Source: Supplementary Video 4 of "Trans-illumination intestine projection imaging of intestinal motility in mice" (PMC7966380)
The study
The authors build a near-infrared system (TIP) that images the mouse intestine non-invasively, in free-moving or anesthetized animals, after an absorbing contrast agent is given by mouth.

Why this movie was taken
It is the anesthetized animal, filmed for comparison with free-moving mice. The mouse is a six-month-old female ND4 Swiss Webster, fasted 24 h, with belly and back shaved, then gavaged with 200 µL of BNc micelles. Light at 808 nm enters through the back and a camera below records what passes through the belly. The single grayscale panel is a projection with no depth information: tissue that transmits light is bright, and intestine filled with contrast agent is dark. Single-color imaging was at 15 frames per second, but the file's playback rate and any frame skipping are not stated. The related comparison was made 2.5 h after gavage; the file itself does not give the time. No clock, scale bar or labels are visible in the frames supplied.

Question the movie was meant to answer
Does the contrast-filled intestine of an anesthetized mouse change shape or darkness over time, and if so where, in what pattern and how often?

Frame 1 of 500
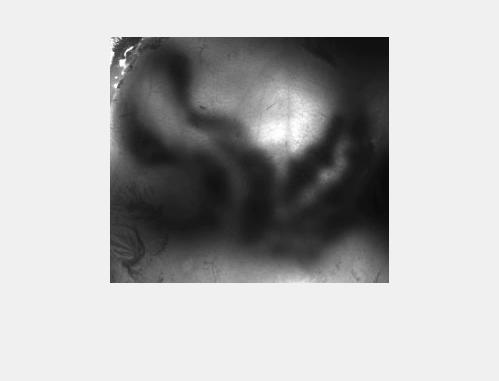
The intestine of this anesthetized mouse is a muscular tube holding swallowed BNc micelles in its lumen, so its loops absorb the 808 nm light and show up as dark, curving bands against more transparent tissue. In its wall, circular smooth muscle narrows the lumen and longitudinal muscle shortens the tube. From other work, interstitial cells of Cajal generate the slow waves that pace small-intestinal contraction, roughly 30 to 40 per minute in mice, while enteric neurons decide whether those waves produce mixing (segmentation) or propulsion (peristalsis). Anesthetics often dampen this activity without necessarily abolishing it, and the movie tests what remains. A contraction should squeeze contrast out of one segment, making it narrower and paler, while a neighbour fills and darkens.

At this moment several loops hold contrast. One slender loop curves down from the flank and becomes paler where it bends toward the middle of the belly, while broader, darker loops crowd together beyond it, probably overlapping in projection. The paler stretch could be contracted, poorly filled or lying deeper; a single frame cannot separate these. The bright, rounded region beside the loops holds little absorber and might be gut-free tissue or the bladder. Breathing will also shift the abdomen, so only local changes in calibre or darkness will indicate motility.

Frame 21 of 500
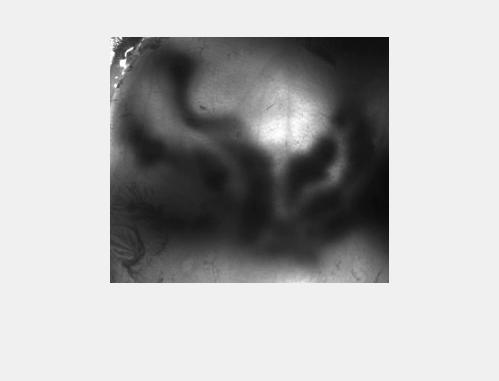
The gut remains motile under anesthesia: the loop beside the transparent region changes from a long oblique band into a shorter, plumper, bean-shaped pocket of contrast. Its flank-side end narrows and pales until the pocket is nearly cut off there, while the pale cleft along its midline side deepens and the gap separating it from the next loop bends. Circular muscle is probably pinching the lumen at that end and gathering contents into a relaxed middle segment, with longitudinal shortening perhaps adding to the plumpness. A loop sliding or turning out of the plane of projection could contribute.

On the opposite flank, the broad loop's continuous dark band breaks into darker patches with a paler stretch between them, consistent with local squeezing, and the slender loop's bend becomes rounder. Near frame 10 all the viscera shift together for a few frames beneath stationary skin marks and then settle, as a breath would move them. The changes of calibre persist after that shift, so breathing alone cannot explain them. One such change does not yet separate mixing from propulsion or give a rhythm.

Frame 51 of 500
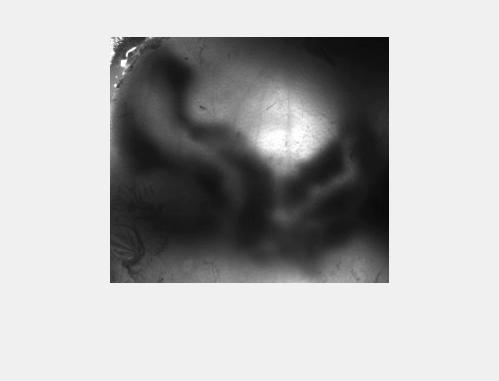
The loop beside the transparent region completes a squeeze, relaxes at that site and then narrows a little nearer the midline. After the last note, its pocket rounded up against the midline cleft, and a narrow waist formed on its flank side, leaving a smaller bead of contrast beyond it. Light brightened beside the waist, as expected if contrast was displaced there. The waist then widened over frames 38-46, pocket and bead merged, and the loop is again a long oblique band, darkest toward the flank. Its midline part is now slimmer and paler, with a small bright notch beside it.

This favours a local ring of circular muscle contracting and relaxing while the next stretch toward the midline begins to narrow, and contrast refills the lumen behind it. One such sequence fits either mixing or a short propulsive step. If the file keeps every frame at 15 per second, pinching and reopening took about a second, compatible with slow-wave pacing, but the rhythm still needs repeats.

On the opposite flank, the broad loop's separate dark patches rejoin into a more continuous band, probably as its own squeezed stretch refills. The slender loop changes much less, apart from brief shifts with the other viscera near frames 30 and 50 that are probably breaths.

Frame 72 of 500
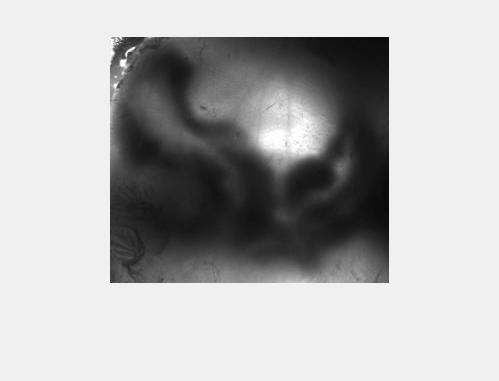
The loop beside the transparent region begins a second squeeze, so its pinching now looks recurrent rather than a one-off event. The relaxed band first thickens toward its flank end. That end then narrows and contents gather toward the midline, so the loop again becomes a plump, dark pocket against the cleft with a thin, paler tail. Circular muscle is probably closing the same flank-side stretch while the middle stays relaxed, though some rotation of the loop could add to the shape change.

Contrast that had lain toward the flank now lies nearer the midline, which strengthens the case for to-and-fro mixing without showing net transport. Similar pocket shapes recur about 45–50 frames apart, roughly 3 s if all frames play at 15 per second. That would be nearer 20 per minute, slower than typical mouse slow waves, but two cycles and an uncertain time base give only a rough estimate.

On the opposite flank, the broad loop's band again separates into darker patches, so local squeezing probably recurs there too.

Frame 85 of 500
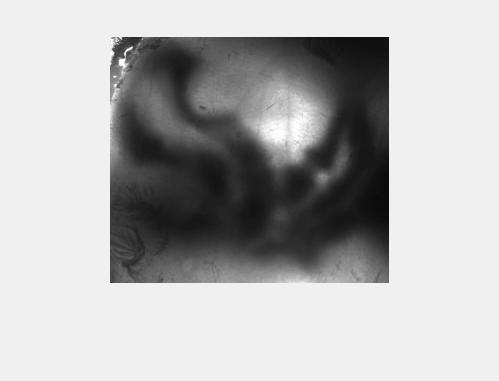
The loop beside the transparent region shifts its squeeze to a new site, as expected of segmentation. The narrowed flank-side tail first reopens and the plump pocket stretches back into a continuous oblique band. A waist then cuts across what had been the relaxed middle, leaving a small, round pocket against the midline cleft and a longer, refilled segment toward the flank. Light brightens on both sides of the waist, so a ring of circular muscle is probably displacing contrast both ways, though a kink in the loop could contribute.

This revises the last note: the flank-side stretch was not the only site closing, and the middle did not stay relaxed. The sequence of pocket then waist resembles the first cycle. The new waist deepens within about 6 frames, or 0.4 s if all frames play at 15 per second. A ring travelling toward the midline remains possible, but the nearly uniform band in between favours separate contractions. The slender loop barely changes.

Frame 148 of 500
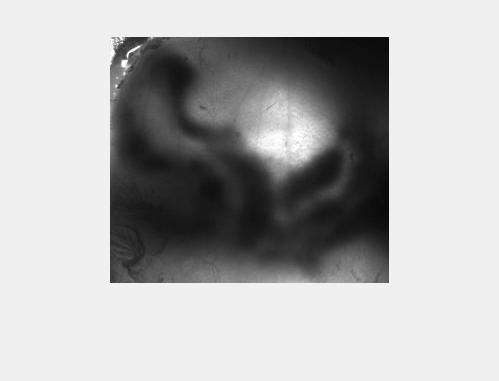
The loop beside the transparent region runs through another full squeeze, stepping from its flank end toward the cleft. The waist near the cleft opens as contrast rejoins into a plump pocket. Circular muscle then narrows the flank end by about frame 115, and near frame 121 a new waist cuts off a rounded pocket against the cleft. Over roughly frames 134-142 a further notch appears nearer the midline as that waist widens and the bright spot beside it fades, so the pocket slims from its cleft end while contrast fills the flank side again. Waists about 40-46 frames apart suggest roughly 20 per minute, if all frames play at 15 per second.

The final change is different. Within about three frames the slender loop and the transparent region's border shift together beneath stationary skin marks, and the loop is flattened into a smooth, sausage-shaped pocket. A breath pushing the viscera is likely. Similar shifts occurred about every 20 frames before this, including one near frame 72, so shapes seen during a shift may be partly respiratory. The local waists formed between shifts and are the stronger evidence of motility.

On the opposite flank, the broad loop is pinched into two patches near frames 115-125, again between breaths.

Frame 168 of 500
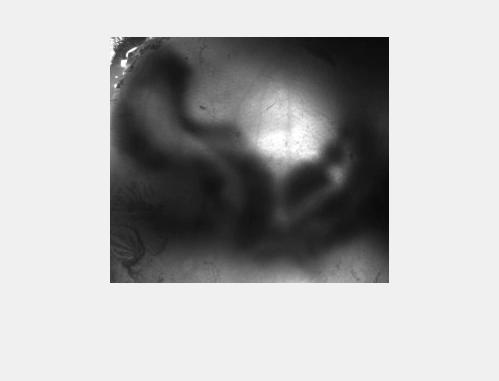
Circular muscle closes a new waist in the loop beside the transparent region, this time toward its flank end. The sausage-shaped pocket is still smooth after the viscera settle, so its form was not just respiratory displacement. A notch then appears and deepens over about 6–10 frames (0.4–0.7 s if all frames play at 15 per second), cutting off a small bead of contrast while the midline portion grows plumper. Light brightens beside the waist, where the lumen has probably been emptied of absorber.

The slender loop and transparent region stay nearly still while this happens, so breathing cannot explain the pinch. They shift together only at the end, much as they did 20 frames earlier, consistent with another breath.

The bead-and-pocket pattern resembles the first cycle, so closure appears to alternate between sites, favouring segmentation. On the opposite flank, the broad loop is pinched into two separate dark patches from about frame 152 to 163, while the viscera are otherwise still. That is probably its own circular muscle contracting; the patches blur only when the breath arrives at the end.

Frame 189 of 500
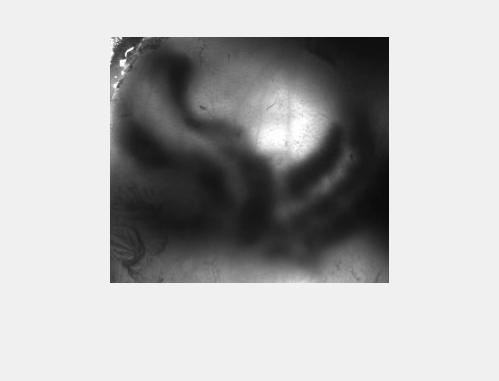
The loop beside the transparent region passes its constriction from the flank end to the midline end, then relaxes. The flank-side bead first rejoins the pocket; within about 7 frames (0.5 s if all frames play at 15 per second) a waist forms nearer the cleft, leaving a small midline pocket and a fuller flank segment. The new waist appears about a quarter of the loop's visible length nearer the midline as the old one fades, without a ring being seen to slide between them. Segments of circular muscle therefore probably contract one after another along the loop. Over the next 6–10 frames the waist widens and contrast rejoins as one band; any net transport cannot be told from refilling.

A waist on the midline side has now formed three times, first about 40 and then about 54 frames apart and at slightly different places. The whole flank-to-midline sequence is steadier, passing the middle of the loop about every 43–45 frames, near 20 per minute on that time base.

At the end, the slender loop and transparent region shift together again, about 20 frames after the last such movement. That spacing suits breathing, and its mismatch with the squeeze interval suggests the constrictions are not simply respiratory.

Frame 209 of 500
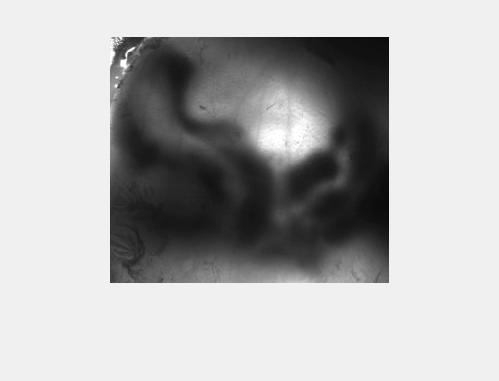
The loop beside the transparent region begins another cycle by closing its flank end, about 40-45 frames after the last flank-side closure. The relaxed band first widens near the midline, then a notch forms toward the flank and deepens over about 7-10 frames (0.5-0.7 s if all frames play at 15 per second), leaving a bead of contrast beyond a plump pocket. Because the pocket swells before the notch is obvious, circular muscle is probably already displacing contents into a relaxed segment, with longitudinal shortening perhaps helping. This return to the flank end supports a repeating flank-then-midline sequence, near 20 per minute on that time base.

The parallel loop across the pale gap also gathers into a rounded dark patch as the gap bends. It may be contracting too, or its neighbour may be pushing it.

The slender loop and transparent region move together only at the end, again about 20 frames after their last shift. The notch was already present, so a breath did not start it.

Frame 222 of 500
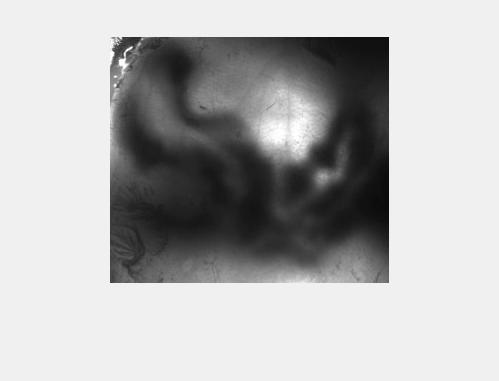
Circular muscle in the loop beside the transparent region shifts its constriction from the flank end to the midline side, completing the flank-then-midline sequence again. The flank-side bead and plump pocket first merge. A waist then forms within about 4-6 frames (0.3-0.4 s if all frames play at 15 per second) and keeps deepening, leaving a small pocket against the cleft and a refilled segment toward the flank.

The brightening beside the loop moves toward the midline in a step, then concentrates beside the waist and stays there. This supports neighbouring rings of circular muscle firing in order from flank to midline, each nearly stationary, with the lumen refilling behind them. From other work, segmentation consists of stationary or very short travelling contractions that mix contents (PMC3989585), which this resembles. The midline waist comes about 40 frames after the last, slightly faster than the overall rhythm, which remains near 20 per minute on that time base.

The parallel loop keeps its rounded patch while the waist forms, then lengthens into an oblique band, probably relaxing or being pushed less by its neighbour. The slender loop and transparent region barely move after the breath near frame 209, so no breath accompanies this pinch.

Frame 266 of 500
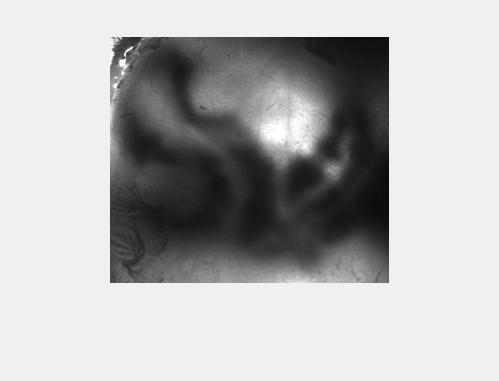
The loop beside the transparent region repeats its flank-then-midline squeeze, so the pattern persists with no sign that the segment is emptying. A plump, contrast-filled segment lies against the cleft with only a small bead cut off at the flank end. The pinch then shifts toward the midline as the bead enlarges and the pocket rounds up, again favouring a short travelling ring of circular muscle, with contents refilling the lumen behind it. The new waist appears within about 3–5 frames and holds almost still for roughly 10 (0.7 s if all frames play at 15 per second), so the ring probably stalls there. It recurs about 45 frames after the last one but sits slightly nearer the flank, leaving a larger midline pocket; the squeeze site varies somewhat between cycles.

The slender loop and transparent region shift briefly just before the waist forms, on the earlier 20-frame rhythm. That breath may nudge the loop, but the waist outlasts it. The opposite broad loop shows a clearer dark arch, perhaps redistributed contents.

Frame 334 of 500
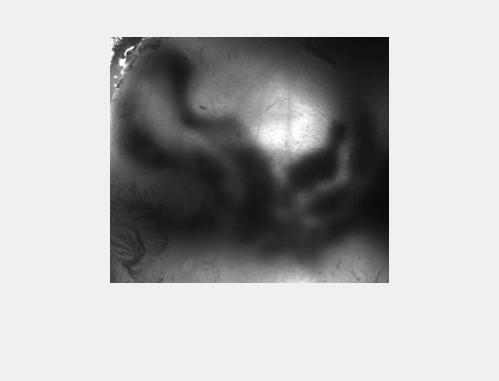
The loop beside the transparent region runs its whole sequence again and shows more clearly how it ends. Circular muscle first releases the old waist and narrows a site nearer the midline by about frame 278. A fresh squeeze then closes the flank end and pinches off a bead near frames 296-307, and from about frame 310 a waist close to the cleft cuts off a small midline pocket. That waist follows the comparable earlier one by about 55 frames, longer than usual, although the sequence as a whole passes mid-loop at roughly 45-frame intervals.

The midline pocket then shrinks, and within about 8 frames (0.5 s if all frames play at 15 per second) it merges with the flank segment into one band. Tissue that the pocket had darkened is now paler, so the next stretch of muscle has probably contracted around the pocket itself. Its contents may have passed onward, been squeezed back toward the flank, or both.

Across the gap, the parallel loop rounds into a separate patch with a new pale stretch at its midline end. Its neighbour is relaxing as this happens, so its own circular muscle probably contributes, weakening my earlier idea of a passive push. The slender loop and transparent region shift briefly near frame 315, then stay nearly still during the merging, so breathing does not explain it.

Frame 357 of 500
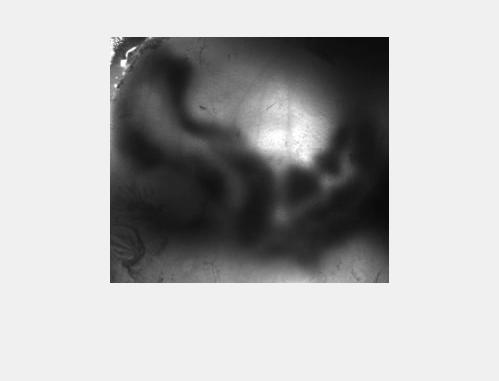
The loop beside the transparent region runs its stepwise squeeze again. Circular muscle first closes the flank end, swelling the oblique band into a plump pocket with only a small bead beyond it. Contents then re-enter the flank side, and within about 4–8 frames (0.3–0.5 s if all frames play at 15 per second) a second waist cuts off a dark, rounded pocket against the midline cleft. The midline pocket lost near frame 334 has thus refilled, so that squeeze did not empty the segment for long. Refilling fits mixing, though a steady flow through the loop would look similar.

The flank closure comes about 138 frames after the one near frame 209, three cycles of about 46, so the pace is holding near 20 per minute on that time base. The parallel loop's rounded patch lengthens into an oblique band meanwhile, as in an earlier cycle, suggesting coupled movement, whether muscular or mechanical.

The slender loop and transparent region shift together near frame 336, before the pinch, and again only after the waist is deep, so those probable breaths did not cause it.

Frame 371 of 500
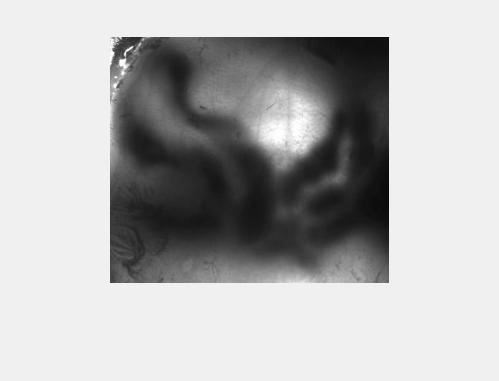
The loop beside the transparent region relaxes its midline waist, and its contents rejoin as one oblique band. The waist holds with little change for roughly 5-7 frames, then opens over about 5 (0.3 s if all frames play at 15 per second). The bright notch beside it darkens as contrast refills that stretch of lumen, while the rounded pocket slims from its cleft end and the pale gap widens where it had bulged. Circular muscle is probably releasing one ring as the next stretch toward the midline narrows, which would move some contents back toward the flank and perhaps some onward. This rejoining follows the last by nearer 40 than 45 frames, so cycle length varies a little.

Across the gap, the parallel loop gathers into a separate oval patch with a pale stretch at its midline end, as it did during the relaxation near frame 334. That repeat favours its own contraction, out of step with its neighbour, though mechanical coupling remains possible.

The slender loop and transparent region settle back early and then stay nearly still, so breathing does not explain the reopening.

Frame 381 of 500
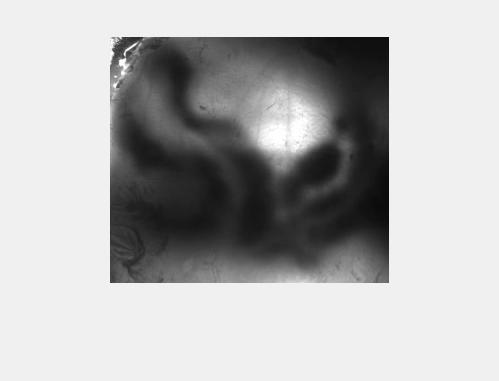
The loop beside the transparent region starts its next squeeze almost as soon as the last one has relaxed. The rejoined band first thickens in its middle; a notch then appears toward the flank and deepens over about 5-7 frames (0.3-0.5 s if all frames play at 15 per second). That leaves a plump, dark pocket with only a small bead beyond it. Circular muscle is probably closing the flank-side lumen and pushing contents into a relaxed segment, whose swelling bends the pale gap around it. This closure follows the last by roughly 40 frames, within the cycle's earlier variation.

Across the gap, the parallel loop's oval patch stretches into a thinner, paler band as the pocket fills. Near frame 209 it rounded up during this phase, so the two loops are less tightly coupled than I suggested.

The slender loop and transparent region shift only at the end, in step with the earlier breathing rhythm and after the notch had formed.

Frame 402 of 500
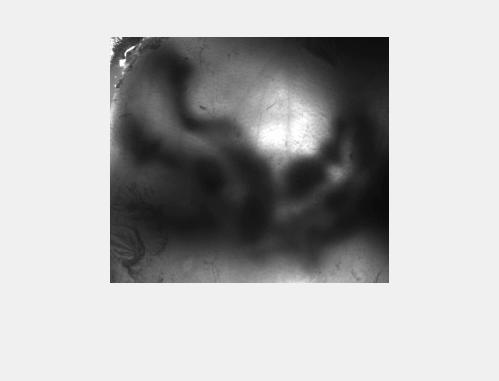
Circular muscle in the loop beside the transparent region carries the squeeze from its flank end inward, then stalls. The plump pocket first stretches into a continuous band; within about 6 frames (0.4 s if all frames play at 15 per second) a waist forms, with light brightening beside it as absorber is displaced. The waist then stays near the same place, separating a rounded midline pocket from a thinner flank segment. It lies nearer the flank than many earlier midline waists, as near frame 266, and follows the last by about 40 frames, again slightly faster than 45.

Across the gap, the parallel loop's thin band gathers into a dark patch beside the waist. On the opposite flank, the broad loop's arch also condenses into a rounded patch. Both changes start before the slender loop and transparent region shift together, and the broad loop's patch persists after they settle. That makes local contraction there likely, as near frame 163, though turning of the loops remains possible.

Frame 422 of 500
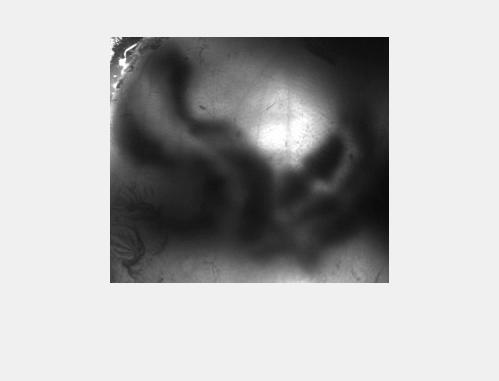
The loop beside the transparent region carries its squeeze onward from the stalled site toward the midline. Contrast re-enters the narrowed flank side, stretching the plump pocket into a nearly even oblique band. Within about 3–4 frames (0.2–0.3 s if all frames play at 15 per second) a new waist cuts off a small pocket against the cleft, while the flank segment fattens and darkens. Brightening beside the loop lengthens along it and then concentrates at the new waist, as expected if the next stretch of circular muscle contracts while the last one relaxes, with contents refilling behind it.

The waist in my last note and this one are therefore probably successive steps of one squeeze, about 20 frames apart, rather than two separate cycles. The 40-frame interval since the previous cycle's matching step still stands, so the rhythm has not broken down.

The slender loop and transparent region shift only after the waist has formed, consistent with another breath. The opposite broad loop keeps its rounded patch from before the previous breath until about frame 417, with the viscera nearly still between breaths. It blurs into a band only with this last shift, so local contraction there remains likely.

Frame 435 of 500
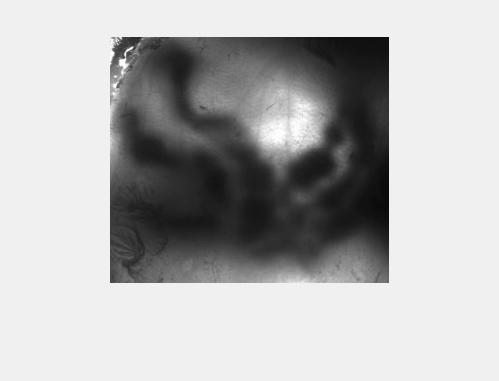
The loop beside the transparent region releases its midline waist and quickly closes its flank side again. Over about 4 frames (0.3 s if all frames play at 15 per second), contrast rejoins as an even oblique band. The midline part then thickens as the flank side narrows, and over the next 6–9 frames a notch cuts off a small bead beyond a plump, dark pocket. Circular muscle is probably pushing contents back toward the cleft, reversing the last flank-ward shift. The lower border of the pocket also narrows close to the cleft, so the previous squeeze appears to be finishing there as the new one starts at the flank. The new pinch forms about 40 frames after the one at a similar place near frame 395, in keeping with recent cycles.

The parallel loop becomes paler and less distinct as the pocket fills, as it did near frame 381. Across the cleft, the midline loop gains a faint pale break, perhaps its own contraction. The slender loop settles early and then stays nearly still while the notch deepens, so breathing does not explain the closure.

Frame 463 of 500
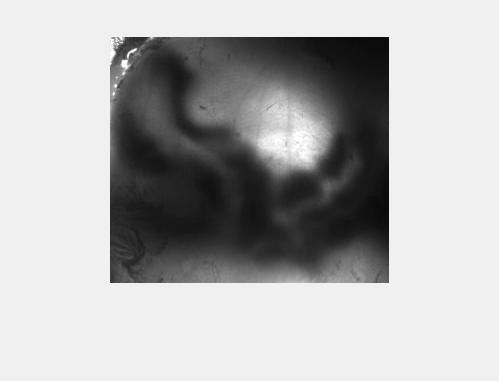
Circular muscle in the loop beside the transparent region carries its squeeze inward from the flank end, then stalls partway along. The plump pocket first lengthens as contrast re-enters the flank side. Between about frames 448 and 451 (0.2 s if all frames play at 15 per second), a waist cuts the band into a rounded pocket against the cleft and a longer flank segment. The waist holds for about 10 frames with a bright spot beside it, where the ring has probably displaced absorber.

This waist follows the last midline waist by about 40 frames and lies slightly nearer the flank than that one did. The site therefore shifts a little between cycles while the flank-to-midline order is kept. On the opposite flank, the broad loop is again pinched into two patches near frames 450-456, between breaths.

The slender loop and transparent region shift near frames 443 and 463, consistent with breaths 20 frames apart. They stay nearly still while the waist forms; the second shift coincides with the pocket flattening, so that change may be respiratory.

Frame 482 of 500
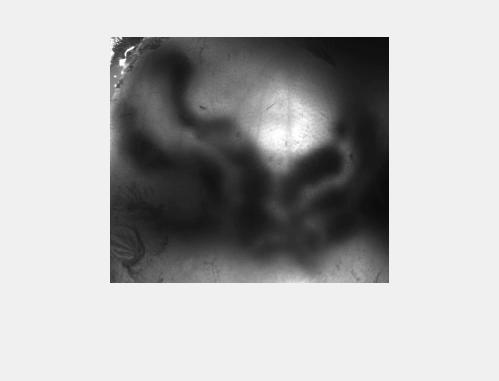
The loop beside the transparent region releases its stalled waist and quickly begins another flank-side squeeze. The pocket and flank segment rejoin as an oblique band within about 3 frames, while the viscera settle from the breath. That may have helped the waist open, but the band stays continuous afterward, so circular muscle has probably relaxed there too. Between about frames 469 and 473 (0.3 s if all frames play at 15 per second), the flank end narrows to a small bead and contents collect just inside it. Over the same frames the midline end is slim, with a bright notch beside it that peaks near frame 475. The previous squeeze has therefore probably reached its last step there, so two sites are narrowed at once with a filled segment between them, as in segmentation. The pocket then thickens toward the cleft as that stretch relaxes.

The flank closure comes roughly 40 frames after the last, keeping the approximate rhythm.

The parallel loop separates into a dark patch with a paler midline stretch, perhaps its own contraction. The slender loop barely moves during the closure, so breathing does not explain it.

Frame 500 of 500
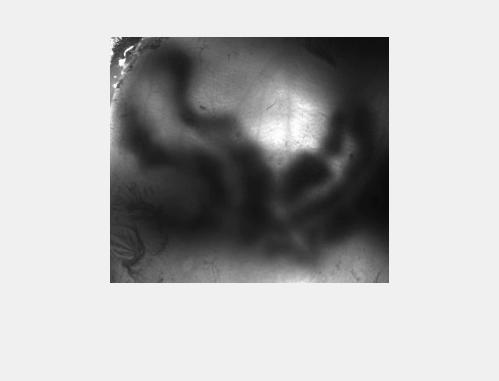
Circular muscle in the loop beside the transparent region again moves its squeeze inward from the flank. Contrast first re-enters the flank end, stretching the pocket into a continuous band; between about frames 488 and 494 (0.4 s if all frames play at 15 per second) a waist forms and then deepens, separating a rounded pocket by the cleft from a longer flank segment. Light brightens beside the waist, probably where absorber has been displaced. The slender loop barely moves as it forms, so breathing is an unlikely cause.

This waist follows the last by about 42 frames. Across the movie the flank-to-midline sequence passes the middle of the loop every 43-52 frames, averaging 46, so the waists near frames 402 and 422 were successive steps of one cycle rather than an extra contraction. The rate is near 20 per minute on that time base.

The parallel loop's patch meanwhile lengthens into a band, and on the opposite flank the broad loop narrows again. Anesthesia thus leaves a local, rhythmic motor pattern that shifts contents back and forth. Its steps run toward the midline, but the refilling loop shows no clear net transport.

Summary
The anesthetized mouse's intestine keeps contracting. Circular muscle narrows the lumen and displaces the BNc micelles, while relaxed segments refill. Interstitial cells of Cajal probably pace this, but the movie does not show them. If all 500 frames play at 15 per second, the record lasts 33 s. In the loop beside the transparent region, squeezes run from the first second to the last, and the sequence passes mid-loop about every 46 frames (3.1 s; range 43-52). Each squeeze starts at the flank end and steps toward the midline in three or four jumps of up to about a quarter of the visible loop, 10-20 frames apart. Each waist stays nearly still while it lasts, and the next appears as it fades. The loop always refills, so net transport is not visible. Mixing by segmentation fits well, but slow onward flow is not excluded. The broad loop on the opposite flank is also pinched repeatedly, while the slender loop changes less. Breathing is separate: all the viscera shift for a few frames about every 21 frames (1.4 s) beneath still skin marks, and the waists form and persist between these shifts.

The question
Yes for shape and darkness, most clearly in the loop beside the transparent region. Frames 85, 266, 402, 422 and 457 show its waist, and frames 168, 209, 381 and 435 show flank-side closure. Frames 140, 238, 332 and 475 show the last step near the midline. The pattern is a repeated, stepwise squeeze from flank to midline, near 20 per minute on the assumed time base. The opposite broad loop is pinched between breaths near frames 120, 158, 300, 345 and 450, so it probably contracts too, at a similar but less regular pace. The parallel loop probably does as well, less clearly. Projection cannot fully separate contraction from rotation, identify the gut segment or establish oral-to-anal direction. Absolute rate and anesthetic effect remain unsettled without a clock and a matched awake recording of the same loop.

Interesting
Both rhythms seem slow. Breathing near 44 per minute and squeezing near 20 compare with about 40 contractions per minute in the proximal small intestine of unanesthetized mice (PMC7817771), and with breathing near 70 per minute under propofol or over 200 under light isoflurane (PMC8493718). Deep or cool anesthesia could slow both, or the time base could be wrong. About one frame in seven nearly repeats the one before, as if the file had been converted to a higher frame rate. If only the distinct frames were taken at 15 per second, the rates become about 23 squeezes and 51 breaths per minute. That narrows the gap without closing it. Time-stamped raw frames with temperature and respiration recording would test this.

The squeeze site shifts in an orderly way. From one cycle to the next, the nearest squeeze comes about 41 frames later and about a tenth of the visible loop nearer the flank. This explains why waists at one place seem to vary between 40 and 55 frames apart, although the sequence is steady. New rings form in segments that were relaxed and filled a moment before. One possibility is that a regular pacemaker wave is gated by a second, local rhythm, as proposed for segmentation (PMC3989585); stretch or enteric inhibition could also set the sites. I am confident of the pattern but not of its cause. Calibre maps with electrical recording, with and without neural blockade, could test it.

The parallel loop sometimes rounds as its neighbour relaxes (frames 334 and 371), but not consistently. It may have its own rhythm or be pushed mechanically. My confidence is low; simultaneous ultrasound or electrical recording from both loops could separate these.

